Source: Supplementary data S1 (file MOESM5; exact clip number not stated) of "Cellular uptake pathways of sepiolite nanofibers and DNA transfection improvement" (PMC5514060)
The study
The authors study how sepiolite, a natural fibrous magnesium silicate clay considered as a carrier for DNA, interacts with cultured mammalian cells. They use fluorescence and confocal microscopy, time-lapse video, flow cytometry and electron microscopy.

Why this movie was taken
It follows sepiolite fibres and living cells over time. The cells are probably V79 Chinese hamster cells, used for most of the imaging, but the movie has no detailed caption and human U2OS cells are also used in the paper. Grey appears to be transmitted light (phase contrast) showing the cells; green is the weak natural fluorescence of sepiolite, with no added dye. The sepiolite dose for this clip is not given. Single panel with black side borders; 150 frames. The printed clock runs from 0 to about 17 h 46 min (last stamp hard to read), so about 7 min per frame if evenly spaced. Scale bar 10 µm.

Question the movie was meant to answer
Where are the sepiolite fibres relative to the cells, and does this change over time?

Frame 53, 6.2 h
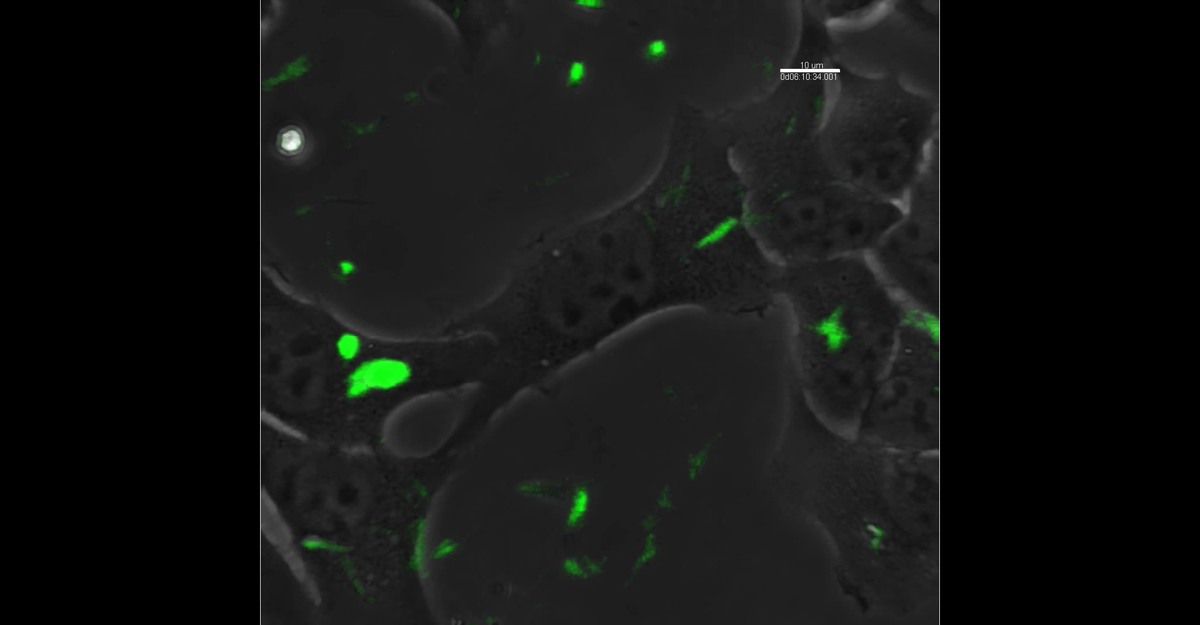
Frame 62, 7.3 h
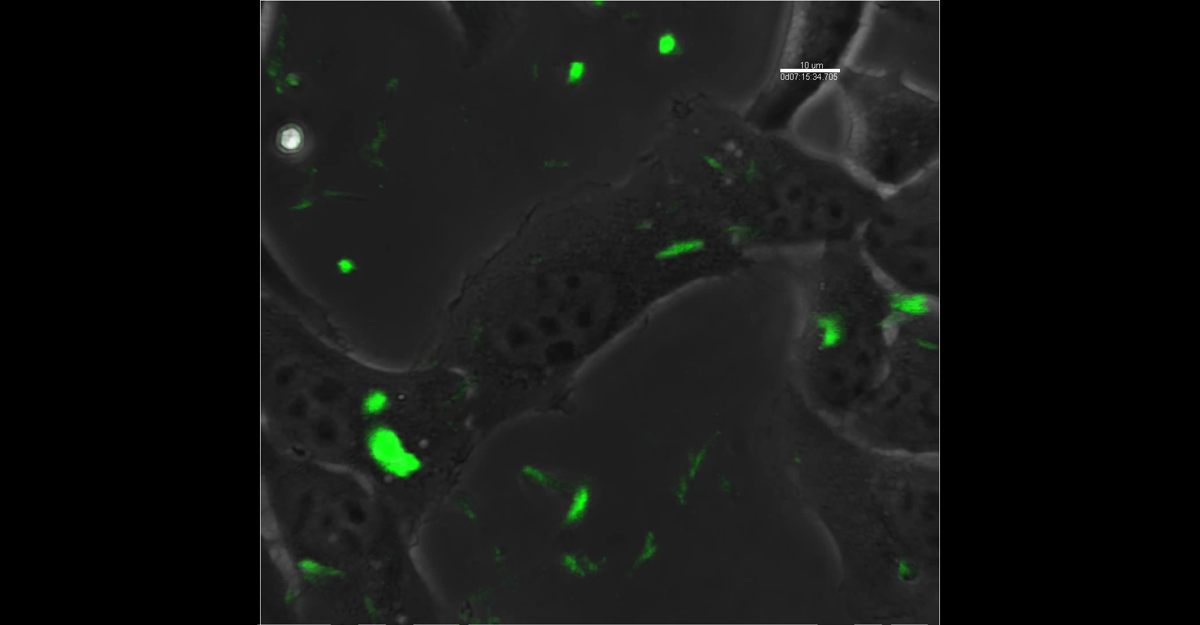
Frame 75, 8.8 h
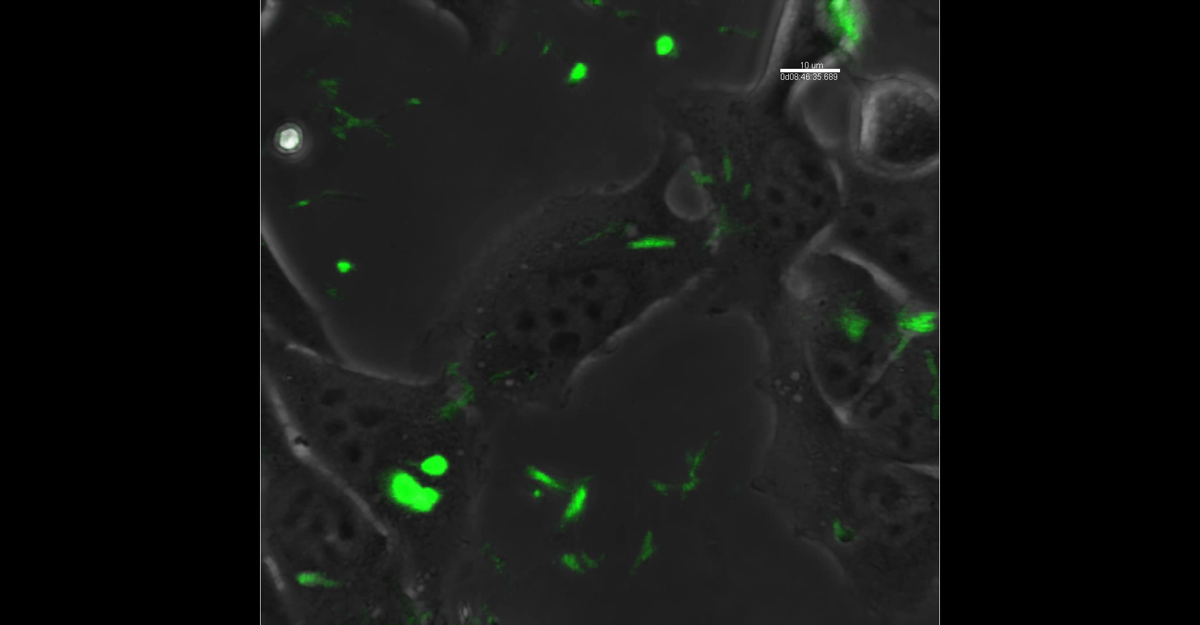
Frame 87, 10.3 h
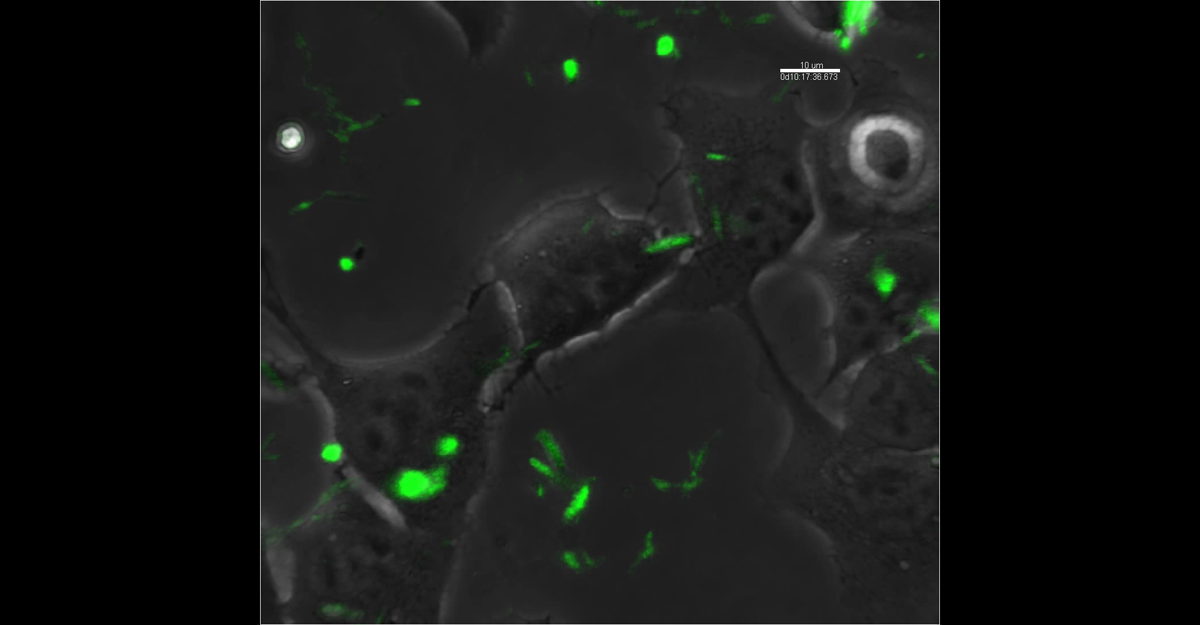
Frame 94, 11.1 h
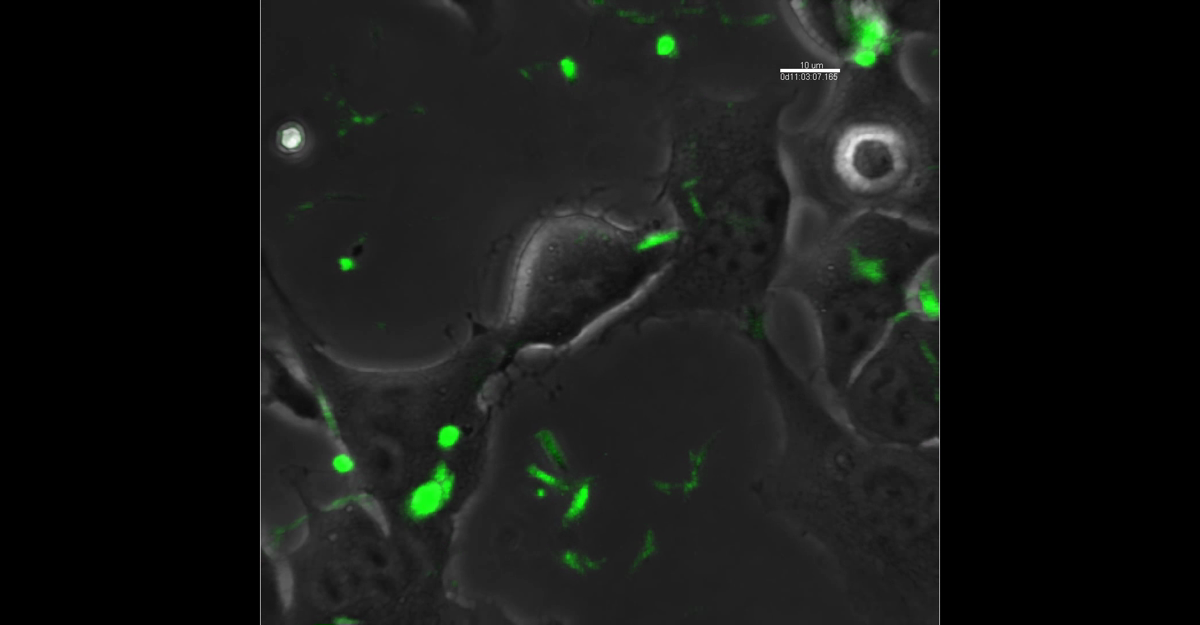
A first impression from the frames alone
The captured bundle turns in one net sense by more than half a turn while its companion clump follows a different path. Seen: the bundle has a smaller lobe that acts as a pointer. The lobe points lower-left at 5.5-6.2 h, down at 6.6 h, lower-right at 7.0-7.3 h, right or upper-right by 8.1 h, and up by 11.1 h, with a brief reversal near 8.6-8.8 h. The net turn is roughly 200 degrees counterclockwise. The smaller clump instead moves from the bundle's left, over its top, to its right by 9.5 h, then partly back. The notes record one right-angle pivot, not a persistent turn. Inference: a swirling cortical or cytoplasmic flow, nuclear rotation, or shear between the two cell sides could drive it. Random turning as the cell reshapes is the simple alternative.

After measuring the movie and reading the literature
Swallowed clay bundle turns over inside a cell
In one cell, a clay bundle about 10 micrometres long swings more than half a turn counterclockwise beside the nucleus over about 5.5 hours, mostly in two hours during which the nucleus itself barely turns, with a later backward swing; this one case looks like an irregular tumble, not a proven steady spin.

One large clay bundle in one V79 cell is followed here. The force that turns it cannot be tested, because these movies carry no cytoskeleton, membrane or flow marker.

The turn itself is real. The smaller lobe can be followed by eye. Adding mask rotations gives about +200° counterclockwise by frame 94, and the long axis alone gives about 210-215° over the same span at three thresholds. A fibre on the glass stays steady within about 4° and known rotations are recovered. The bundle is seen in one plane, and its outline shrinks around frames 79-83, so some of the middle section may be tilt.

It is not a steady spin. About 180° occurs in 1.8 h (frames 53-68). The bundle then swings back about 60° (70-78), longer than the reader's brief reversal, forward about 80°, and rests from about frame 98. Of 47 steps, 28 are counterclockwise, 10 clockwise and 9 zero. Sign-flip tests give P = 0.006 for single frames but 0.05-0.08 for blocks, in a window chosen after the fact. A preferred sense is not established.

The companion clump takes a different path, from the bundle's left, over its top, to its right by about frame 80, then partly back. Its bearing moves opposite to the bundle's spin during the main tumble, so the two are not one rigid body.

Nuclear rotation was suggested as a driver. Followed frame by frame, the nucleolar pattern stays within 6° over frames 53-67 while the bundle tumbles, then turns 45° clockwise by frame 80. Some long-gap matches gave +54 to +60° at low correlation; they disagree with the frame-by-frame track and with the nucleoli followed by eye. The nucleus therefore does not carry the tumble. My earlier reading of a steady counter-rotation is also withdrawn. Part of the later back-swing may be a shared swivel of the cell contents.

None of the 3 other movies repeats it, and only 2 could be measured. A needle in MOESM2 swings about 105° the opposite way around uptake and then stays nearly fixed; the MOESM4 bundle wanders through a division; MOESM3 is too faint.

The source paper reports uptake, near-nuclear position and transfer, probably this clip as 'Transfert D', but no rotation in the text and figures examined. The nearest opened paper shows asymmetric particles rotating during phagosome transport. What is left as new is one larger case beside a nearly still nucleus. I judge it an ordinary, irregular tumble. Labelled actin and microtubules in many loaded cells would be needed to test shear.

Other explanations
Local shear between nucleus and cell edge, or a small cytoplasmic swirl: about 18%. For: bundle +180° while clump bearing falls about 50° over 53-68. Against: reversal, a still nucleus, no flow marker, 1 case. Not testable here.
Nuclear rotation carrying the bundle: under 3%. Tested and against: nucleus within 6° over 53-67, then turns clockwise; the adverse +54 to +60° long-gap matches are low quality, and even they would cover only part of the turn.
Rigid whole-cell rotation: under 3% for the net turn, since clump and nucleus do not follow; possible part of the back-swing.
Built-in handed rotation: about 2%. Against: the MOESM2 needle turns the opposite way and MOESM4 has no clear sense.
Lobe misidentified, or tumbling in depth seen as turning: about 5%. Against: axis-only angle agrees at three thresholds. For: area change at 79-83, single plane.
Drift or display artefact: under 1%.

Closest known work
Nearest: PMC9512794 (opened at passages): snowman-shaped 1 µm particles in macrophage phagosomes, followed for translation and rotation during microtubule-based transport toward the nucleus. Same: an asymmetric swallowed cargo turns as it travels. Left as new: only the size (10 µm), the V79 cell, and a half-turn beside a nucleus that hardly turns, in 1 case.
PMC5638882 (opened at passages): gold nanorods rotate during endocytosis and transport in A549 cells; nanoscale and seconds.
PMC12387757 (opened at passages): Caco-2 nuclei rotate clockwise with cytoplasm circulating the same way. Differs: here the nucleus is nearly still during the main turn.
PMC9767927 (abstract only): kinesin-coated nanorods yaw one way in vitro. PMC1592113 (abstract only): swallowed nickel nanowires oriented by a magnet.

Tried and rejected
My first reading, that bundle and nucleus counter-rotate, is withdrawn: a better track shows the nucleus nearly still during the main tumble. The first automatic nucleus track drifted off centre; two- and four-frame matching with hand-set centres failed at 61-63 and 71-73. Lobe direction from skewness flips at frame 96, so an axis-only angle was used as a check. MOESM3 tracking failed. Steady alignment along the nuclear edge does not hold at 62-68 (inference).

